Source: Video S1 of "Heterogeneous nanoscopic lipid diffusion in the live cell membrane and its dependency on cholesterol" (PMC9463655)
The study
The authors attach 30-nm gold nanoparticles to single biotinylated phospholipids (saturated DSPE or unsaturated DOPE) in the plasma membrane of live PtK2 cells, track them at high speed, and test how cholesterol and temperature affect their motion.

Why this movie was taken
It illustrates the basic tracking method on one lipid, which the text indicates is DSPE, apparently in an untreated cell at 37°C. Imaging is label-free of fluorescence: contrast-enhanced coherent brightfield (COBRI) microscopy records laser light scattered by the particle interfering with transmitted light, in greyscale. The stationary cell background has been largely removed computationally. The gold particle is the dark spot with a paler surround; the blue dot appears to mark its fitted position, and the orange line is the reconstructed trajectory so far. Single panel. Acquired at 10,000 frames per second; the printed clock runs from 0.000 to 4.130 s over 414 movie frames, so about 10 ms per movie frame. Scale bar 500 nm.

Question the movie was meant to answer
Can a single labelled lipid be followed continuously on a live cell membrane, and what path does it take?

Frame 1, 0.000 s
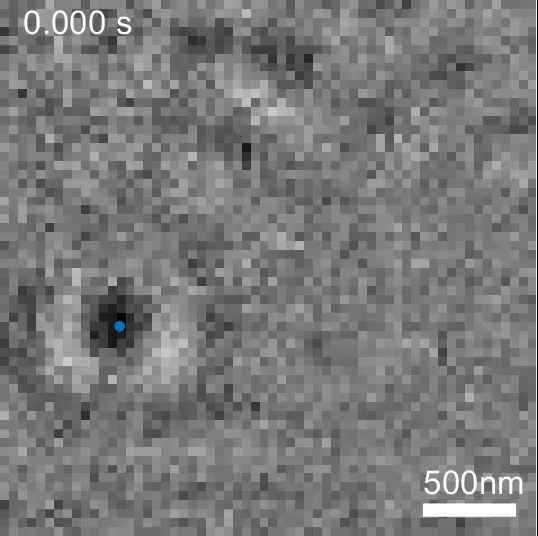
A single phospholipid, probably DSPE, sits in the plasma membrane of a live PtK2 epithelial cell, carrying a 30-nm gold particle on its biotinylated headgroup outside the cell. The lipid itself is under a nanometre across and invisible. The gold reports its position, and its scattered light makes a dark spot roughly 300 nm wide, a width set by diffraction rather than by any membrane structure.

The membrane is a fluid bilayer in which thermal collisions push lipids sideways at random. From other work, cholesterol packs closely against saturated chains such as DSPE's, while membrane proteins and the underlying actin cortex can obstruct or transiently confine lipids. A gold tag may also slow its lipid, or crosslink several if it binds more than one. The experiment asks whether one lipid can be followed without gaps, and whether its path looks like free wandering or shows pauses and confinement.

At time zero the labelled lipid has a clear position but no recorded history: the fit lies within the spot and no trajectory has been drawn. One position cannot reveal mobility. The surrounding membrane is not empty; its stationary scattering has been largely subtracted, so obstacles there would have to be inferred from the lipid's motion.

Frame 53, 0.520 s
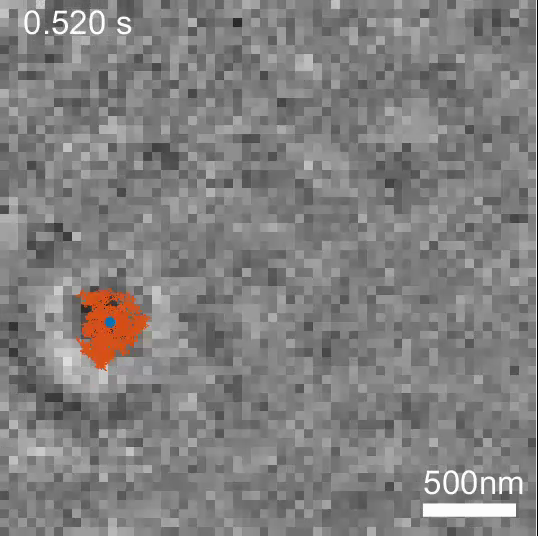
The labelled lipid is mobile but has stayed local: thermal collisions have carried it back and forth over one patch of membrane about 400 by 450 nm, and it now lies only about 55 nm from its start. The gold spot shifts with the fitted position, and the patch far exceeds a plausible localization error, so this is real movement of the tagged lipid.

The lipid's 10-ms steps are close to 100 nm and imply about 0.24 µm²/s, yet the same motion gives only about 0.11 over 80 ms and 0.05 over 200 ms. It covered nearly 300 nm within the first 0.09 s, but the patch is only about 1.5 times wider after 0.52 s, where free diffusion would on average have widened it about 2.4-fold. It reached the patch's lower margin between 0.35 and 0.43 s, then came back to the middle.

The lipid therefore turns back more than chance would make it: a simulated free walk with steps this large stays within so small an area in fewer than one run in a hundred. Confinement is likely, perhaps by cortex-anchored proteins, cholesterol-rich packing or tag crosslinking, which the path cannot separate. In other work on PtK2 cells, gold-tagged DSPE hopped between compartments of about 100 nm every 8 to 10 ms [PMC12597221], so this patch would be larger and longer-lived than one of those.

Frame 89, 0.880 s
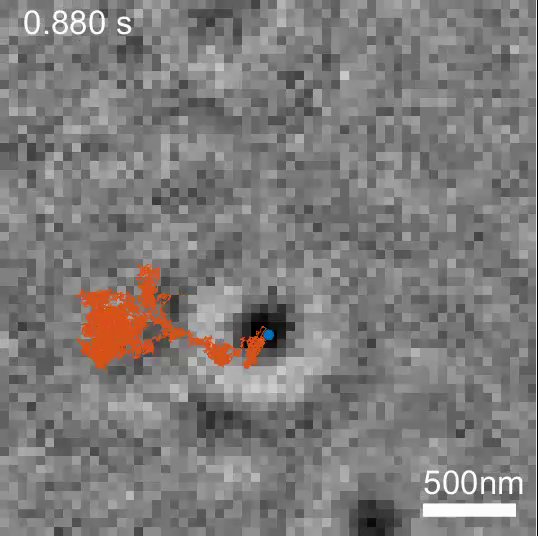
The labelled lipid has left the patch where it spent its first half second and is now about 860 nm from its 0.52 s position. The exit was not a straight run. The lipid was at the patch's margin at 0.58 s, swung some 430 nm along that side by 0.64 s, doubled back, and was clear of the patch by 0.70 s. It then moved along a narrow path, covering about 270 nm by 0.76 s, slowed in a cluster roughly 150 nm wide around 0.82 s, and moved on through a second small cluster.

The escape weakens a lasting tether or closed trap as the cause of the earlier local motion. Dwelling, then leaving, would fit transient confinement, for instance by cortex-anchored proteins that open a gap. But a free random walk with the mobility suggested by the first 0.09 s could occasionally travel this far in 0.36 s, and the reversals argue against directed transport. The gold and the fit stay together throughout.

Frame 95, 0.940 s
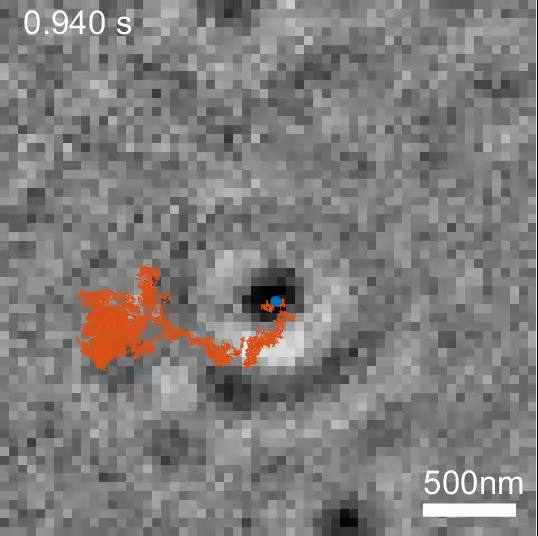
The labelled lipid keeps wandering outside its first patch, in a pause and then a short run. From 0.88 to 0.91 s its sampled positions stay within about 35 nm of one another. It then shifts roughly 90 to 100 nm in each of the next two 10-ms steps before slowing again. Its net move is about 185 nm, mostly sideways to its escape route, leaving it only slightly farther from its 0.52 s position.

A brief obstacle that opened, such as a cortex-anchored protein, could produce this rhythm. So could chance: steps of 100 nm in 10 ms imply roughly 0.25 µm²/s, plausible for a tagged lipid diffusing freely, and so short a pause needs no trap. The turn gives no support to directed transport.

A second dark spot, probably another gold-tagged lipid, moves in a different direction, so common drift of cell or stage cannot explain the motion. The fit stays on the gold; the trace's faint join near its end is probably compression.

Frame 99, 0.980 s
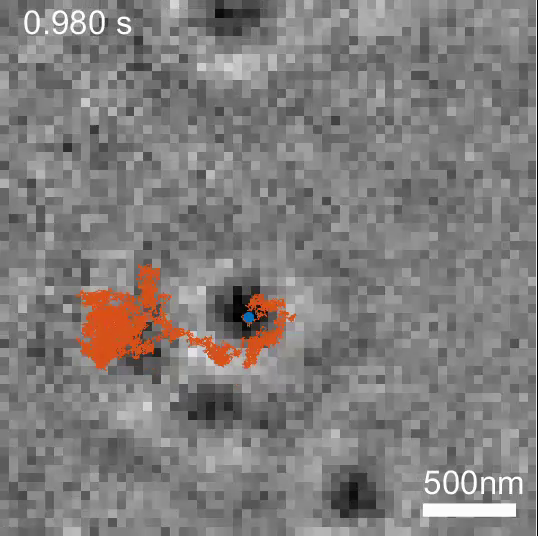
The labelled lipid has turned back partway toward its first patch, at a more even pace than in its last run. Each 10-ms step is about 50 nm: the first two carry it sideways and the next two bend toward its earlier path. It ends about 170 nm from its 0.94 s position and still about 80 nm from its earlier outbound track.

No visible pause or jump marks a barrier or its opening. These steps imply roughly 0.07 µm²/s, below the estimate for the preceding fast run. A tagged lipid meeting denser packing or cortex-anchored proteins could slow this way, but four steps are too few to show that its mobility changed. The curving path hints at a loop, yet successive random kicks can produce one without an obstacle to skirt.

The second gold spot shifts about 150 nm in a different direction, mostly in the first 10 ms, so shared drift still cannot explain the motion. The fit stays on the gold, and the trace now joins up, so the earlier faint join was no tracking gap.

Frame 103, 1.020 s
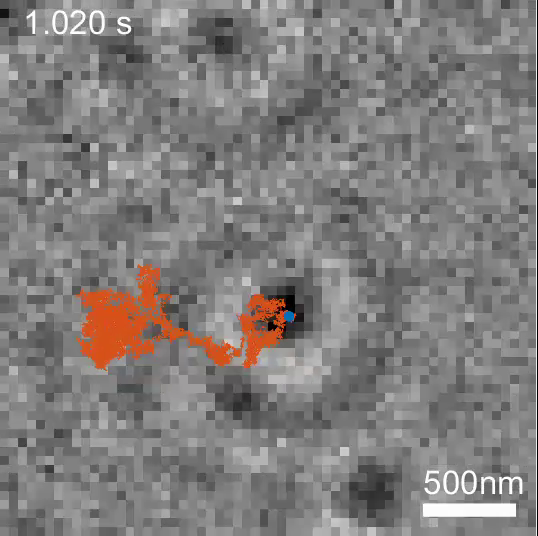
The labelled lipid has doubled back across the membrane it had just circled, so its looping path was probably not a detour around a fixed obstacle. Its first two sampled steps are short, about 45 and 25 nm, but the trace shows it wandered farther between them, reaching its earlier outbound track and closing the loop. It then moved about 120 nm in each of the next two 10-ms steps, passing through the loop's interior to the far side. It ends about 215 nm from its 0.98 s position, on membrane it had visited before.

The two fast steps imply roughly 0.3 µm²/s, close to the earlier fast run, so the intervening slower stretch looks like a fluctuation, not a lasting loss of mobility. Random kicks suffice to explain this recrossing; a small or short-lived obstacle remains possible.

One neighbouring gold spot shifts about 100 nm the same broad way, but another moves mainly crosswise, so shared drift cannot account for the path.

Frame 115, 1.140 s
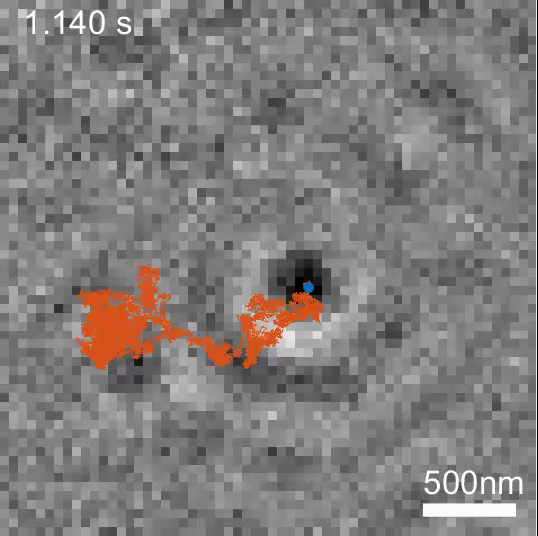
The labelled lipid has moved beyond its loop into membrane it had not sampled before, then lingered there. It advanced about 60 and then 110 nm in the first two 20-ms steps, fell back about 65 nm, and afterwards made short moves of 40 to 55 nm that carried it sideways to its advance. The path fills a new cluster roughly 200 nm across, and the lipid ends about 190 nm from its 1.020 s position.

These steps imply about 0.06 µm²/s, several times below the preceding fast run but close to the slower stretch before it. The net displacement is about what independent random steps of this size would produce, so no trap is needed. Denser lipid packing or cortex-anchored proteins could still be slowing it, but six steps cannot establish a lasting change.

A neighbouring gold spot moves roughly the opposite way and leaves the field, again ruling out shared drift as the explanation.

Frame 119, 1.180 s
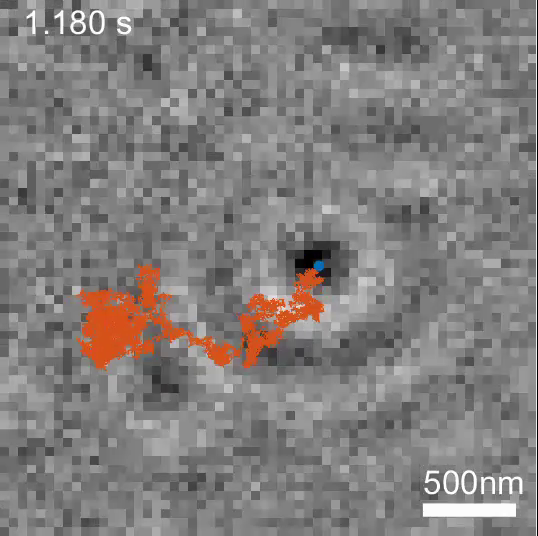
The labelled lipid has moved out of the cluster where it had just been lingering, which weakens the idea that something there was holding it for long. For the first 30 ms it jittered just beyond the cluster's edge, with net steps of about 35, 70 and 45 nm. The third step reversed much of the second, leaving it only about 20 nm from its 1.140 s position. It then moved about 110 nm in the last 10 ms onto fresh membrane, ending some 130 nm away.

The first three steps imply roughly 0.07 µm²/s, similar to the preceding slow stretch, and the last roughly 0.3 µm²/s, similar to earlier fast runs. A briefly opened gap in cortex-anchored proteins could give this change. So could chance, because a freely diffusing lipid's step lengths vary widely, and a single long step cannot tell the two apart. The fit remains within the gold spot, and the trace extends without a visible gap.

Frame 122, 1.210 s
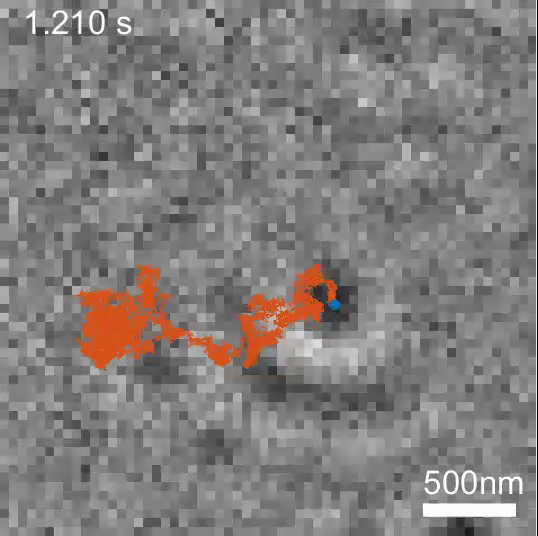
The labelled lipid has turned back from its last outward step and run along the flank of the cluster it had just left, on membrane it had not sampled before. Its three 10-ms steps measure about 85, 70 and 70 nm and point nearly the same way, so its net displacement of roughly 225 nm almost equals their sum. They imply about 0.14 µm²/s, between the earlier slow and fast stretches, with no visible pause.

This straightness could suggest transport or motion along a barrier, but the fine trace bows outward. Among so many random steps, three aligned ones are expected now and then. The new arc partly encloses an unvisited gap about 100 nm wide, which might hold an obstacle such as a cortex-anchored protein. The lipid later crossed its previous loop, though, so the gap alone is weak evidence. A neighbouring spot beside the first patch does not share the run, which argues against drift.

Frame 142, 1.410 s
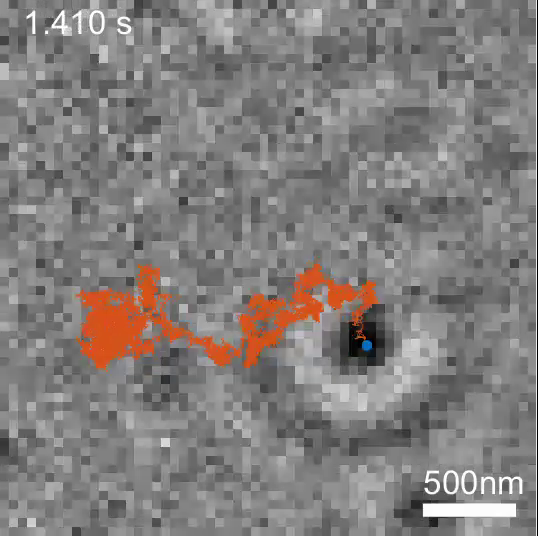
The labelled lipid first lingered, then broke away onto fresh membrane. From 1.210 to 1.310 s it moved back and forth in a patch roughly 130 nm wide, encroaching on the unvisited gap it had just skirted, which further weakens the case for a fixed obstacle there. By 1.340 s it had shifted about 120 nm to an adjoining patch, where it lingered until at least 1.380 s. It then travelled roughly 260 nm in 30 ms, leaving a sparse, winding strand.

These moves imply about 0.05 µm²/s before the run and 0.5 µm²/s during it. So long a run would be very unlikely at the slower mobility, but picking out an extreme step exaggerates the contrast, and an intermediate mobility could occasionally produce both. Small patches joined by quick exits would fit transient hindrance by cortex-anchored proteins or lipid packing, though neither is visible. A gold spot near the field's edge moves far less during the run, arguing against drift.

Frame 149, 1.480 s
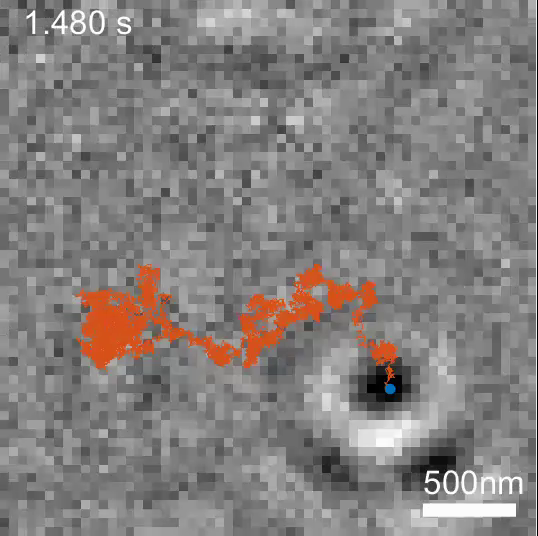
The labelled lipid has again lingered and then moved off abruptly. After moving about 85 nm onto fresh membrane by 1.420 s, it spent roughly 50 ms in a patch about 140 nm wide, taking 10-ms steps of about 25 to 80 nm that left it only about 20 nm from where it entered. It then moved about 185 nm in the final 10 ms, and the gold spot shifted with the fit.

The dwell implies about 0.06 µm²/s and the exit about 0.9. At a single intermediate mobility of about 0.15, five such short steps would be mildly unusual and one step this long would come up only about once in several hundred. Singling out an extreme step overstates the contrast, so one mobility cannot be excluded here. The densely filled patch also shows that the lipid roamed more than its net steps suggest, as expected within a leaky enclosure. Transient hindrance therefore gains modest support, perhaps from cortex-anchored proteins, lipid packing or brief tag crosslinking.

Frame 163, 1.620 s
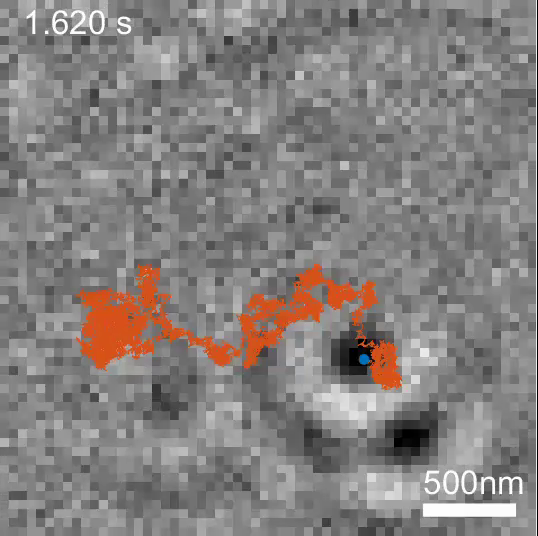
The labelled lipid has not gone far after its 185-nm run. It drifted back about 130 nm by 1.500 s, then moved among the earlier dwell patch, the run's endpoint and the membrane between them, filling one elongated region about 150 by 260 nm. So the apparent exit at 1.480 s is better read as an excursion to the far side of a larger region, which weakens it as evidence for a tight trap.

From 1.530 to 1.600 s the lipid stayed near the run's endpoint with 10-ms steps of about 15 to 70 nm, implying about 0.04 µm²/s, and finished only about 50 nm from where it began. It then moved about 150 nm in the last 10 ms, out of the region's side and back near the strand by which it had arrived. Over the whole interval its mobility is about 0.12 µm²/s across 10 ms but only about 0.03 across 60 ms. Free diffusion would seldom fall that much in so short a record, so the repeated turning back fits loose confinement by cortex-anchored proteins or lipid packing, though chance revisiting remains possible. A neighbouring gold spot moves similarly in the last 20 ms, but a fainter one beside the first patch hardly shifts, arguing against whole-field drift.

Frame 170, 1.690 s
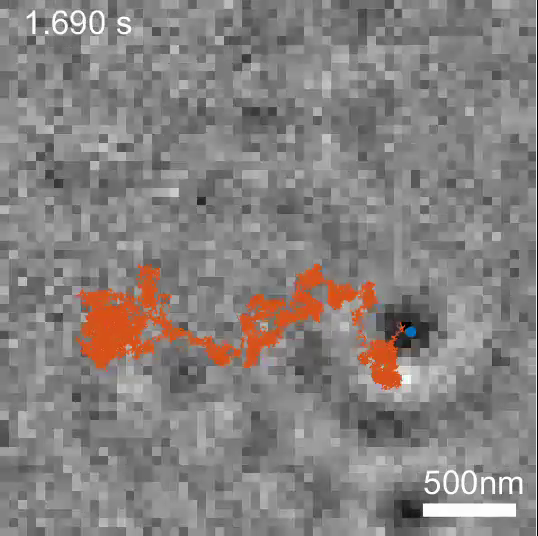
The labelled lipid first went back into the region it seemed to have left, then escaped onto fresh membrane. It moved about 60 and 30 nm in the first two 10-ms steps, crossed about 90 nm into the region's middle by 1.660 s, and lingered with a 20-nm step. It reached the border by 1.680 s and moved about 140 nm beyond it in the last 10 ms, leaving a thin strand on the side opposite its arrival. The apparent exit at 1.620 s was therefore only a side lobe.

The lipid thus spent roughly a quarter second within about 250 nm. The steps before the border imply about 0.06 µm²/s, and free diffusion at that rate would spread a similar distance, so the region's size alone does not require confinement, although the repeated turning back up to 1.620 s favours it. The last step implies about 0.5 µm²/s, which again suits a leaky enclosure whose cortex-anchored barrier was crossed, but could be chance. The neighbouring gold spot barely moves in that step, arguing against drift.

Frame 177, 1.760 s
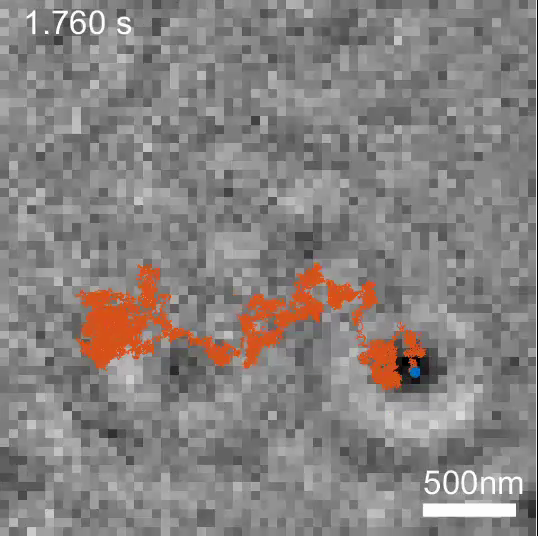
The labelled lipid has not carried on outward. It has turned and moved down the flank of the region it just left, on fresh membrane, and then nearly stopped. It made 10-ms steps of about 70 and 75 nm, fell back about 55 nm, then shifted roughly 115 nm over 20 ms, implying about 0.13 µm²/s. The last two steps are only about 10 nm each, and the net move is about 220 nm.

Two such short steps in a row are unlikely at the preceding mobility, so a brief hold is possible, perhaps by tag crosslinking or an immobile membrane protein. But 20 ms is short, and the position marker could hide fine wandering. The lipid stayed roughly 50 to 70 nm from the old region without re-entering. That strip might be a cortex-anchored barrier, though chance can leave such a gap in so little time. The faint spot near the first patch barely shifts, arguing against drift.

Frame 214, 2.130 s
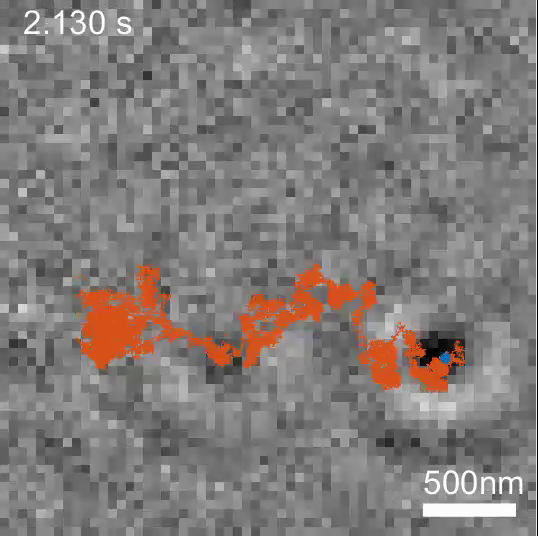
The labelled lipid stays almost stopped for the first part of this interval and then resumes its wandering. It roamed about 60 nm and was back within 10 nm of its 1.760 s position at 1.820 s. Over the next 100 ms its 10-ms steps averaged only about 20 nm, inside a spot about 90 by 40 nm, implying roughly 0.01 µm²/s. Counted from 1.740 s, the slow spell lasted about 0.18 s at about 0.02 µm²/s, more than ten times below the first half second.

A free walk of constant mobility almost never produces so long a slow spell, so the earlier suggestion of a brief hold gains support. The lipid may have met an immobile or cortex-anchored protein, or its gold may have bound a second lipid. Similar streptavidin-coated gold carries several binding sites [PMC12597221], and the path cannot tell these apart.

The release came at about 1.92 s, after which the steps recovered to about 0.09 µm²/s. The lipid was about 190 nm from its 1.760 s position by 1.940 s and about 240 nm away near 2.05 s, came back to within 75 nm at 2.080 s, and ends about 180 nm away, having filled a region roughly 280 nm across. Over the whole interval mobility falls from about 0.06 µm²/s across 10 ms to 0.02 across 60 ms, which fits a leaky enclosure. The strip of about 50 nm beside the older region remains uncrossed, though the lipid mostly wandered away from it.

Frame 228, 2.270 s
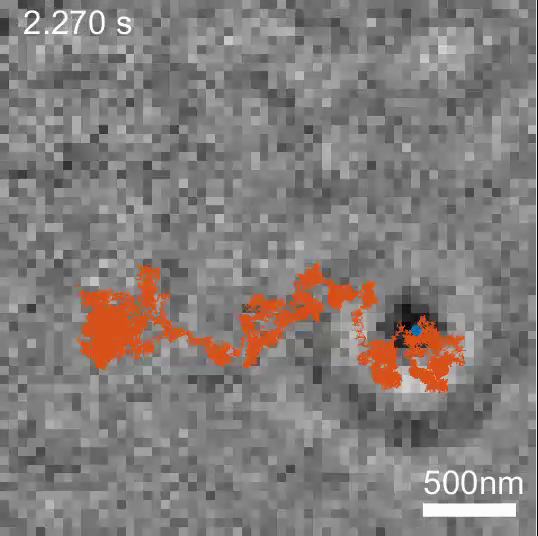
The labelled lipid has wandered back toward membrane it crossed around 1.7 s, closing an open bay in its own track. It shifted only about 35 nm by 2.150 s, then about 165 nm by 2.180 s to the tip of an earlier excursion. It turned back about 120 nm onto fresh membrane by 2.200 s. After moving only about 15 and 35 nm over the next 50 ms, it shifted another 65 nm, ending about 215 nm from its 2.130 s position and close to its earlier outward strand.

The lipid has now crossed the upper part of the bay, so nothing lasting blocks it there, but it went round a pocket about 75 nm wide below, which stays unvisited and untested. The path also takes the lipid past the upper limit of the region described at 2.130 s, weakening that region as an enclosure. The steps imply about 0.1 µm²/s, so the mobility lost in the slow spell is fully restored, and the net move is about what independent steps of this size would give, so ordinary diffusion suffices. The strip beside the older region remains largely unvisited, leaving a local cortex-anchored barrier possible there but untested.

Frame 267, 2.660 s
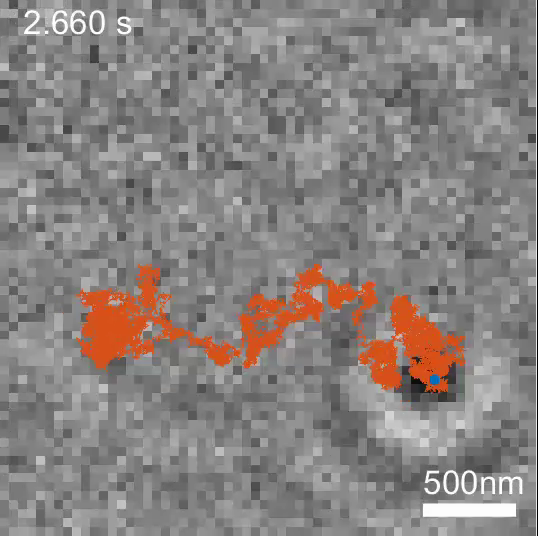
The labelled lipid makes an excursion onto fresh membrane, then returns through the bay it had enclosed and ends deep in ground it covered before 2.130 s. It shifted about 95 nm sideways by 2.340 s and 145 nm outward by 2.400 s, and by 2.460 s it had filled a lobe roughly 140 nm wide. It then came back about 265 nm by 2.530 s, and later intervals moved it only about 60 and 80 nm.

Most of the bay is now filled, including most of the pocket still empty at 2.270 s, so it held no large lasting obstacle. The moves imply about 0.075 µm²/s overall, close to the preceding estimate. The net 285 nm is within what independent steps of this size would give, so the reversal needs no pull or trap. Repeated return to this membrane would also fit loose, leaky corralling by the cortex. The strip beside the older region has narrowed at its top, but its lower part remains unvisited although the lipid passed close by. That keeps a local barrier there possible, not demonstrated.

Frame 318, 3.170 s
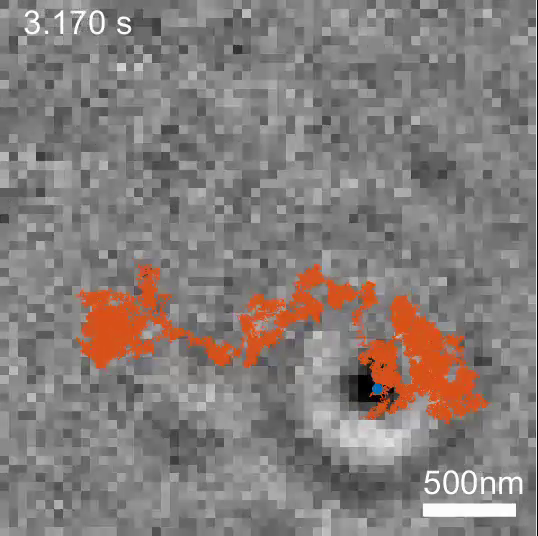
The labelled lipid has returned to the older region it left around 1.7 s, passing the lower end of the strip it had so long left uncrossed. It first looped onto fresh membrane, moving about 170 nm by 2.740 s and 285 nm sideways by 2.830 s. It then came back about 80 and 220 nm, so by 3.000 s it lay only about 70 nm from its 2.660 s position. After shifting only about 35 nm by 3.080 s, it moved about 215 nm to the older region's edge.

Any barrier along the strip was therefore not continuous or permanent. The upper strip is still mostly unvisited, so a short cortex-anchored obstacle could remain there, or the lipid may simply not have sampled it. The moves imply about 0.1 µm²/s, slightly above the previous estimate, and the net 310 nm is well within what random steps of this size would give. Ordinary diffusion suffices, and long-lasting corralling loses support.

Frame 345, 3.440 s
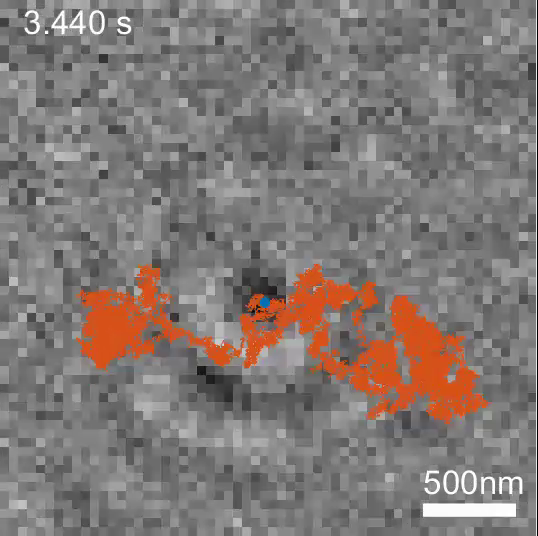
The labelled lipid has left the right-hand regions where it spent about two seconds and wandered back to the loop it crossed around 1.0 s, roughly 760 nm away. It shifted only about 80 nm by 3.220 s, then about 220 and 170 nm onto fresh membrane, laying down a new strand below its outward route. After slowing to about 80 nm in 50 ms, it rejoined that route, turned about 195 nm upward by 3.400 s, then moved about 275 nm sideways into the loop.

The lipid is not stepping faster than before: its 10-ms steps imply about 0.145 µm²/s, almost the same as in the preceding interval. It travelled farther because fewer of its steps cancelled, so over 40 to 50 ms the moves give about 0.19. The net move is about 1.9 times what independent steps would typically give, expected perhaps once in forty such intervals, and the turns fit diffusion better than motor-driven transport.

Any corrals here were therefore leaky, and the return argues against steady outward flow carrying the lipid. The loop's interior is now partly filled, further weakening a lasting obstacle there. The unvisited upper strip remains untested.

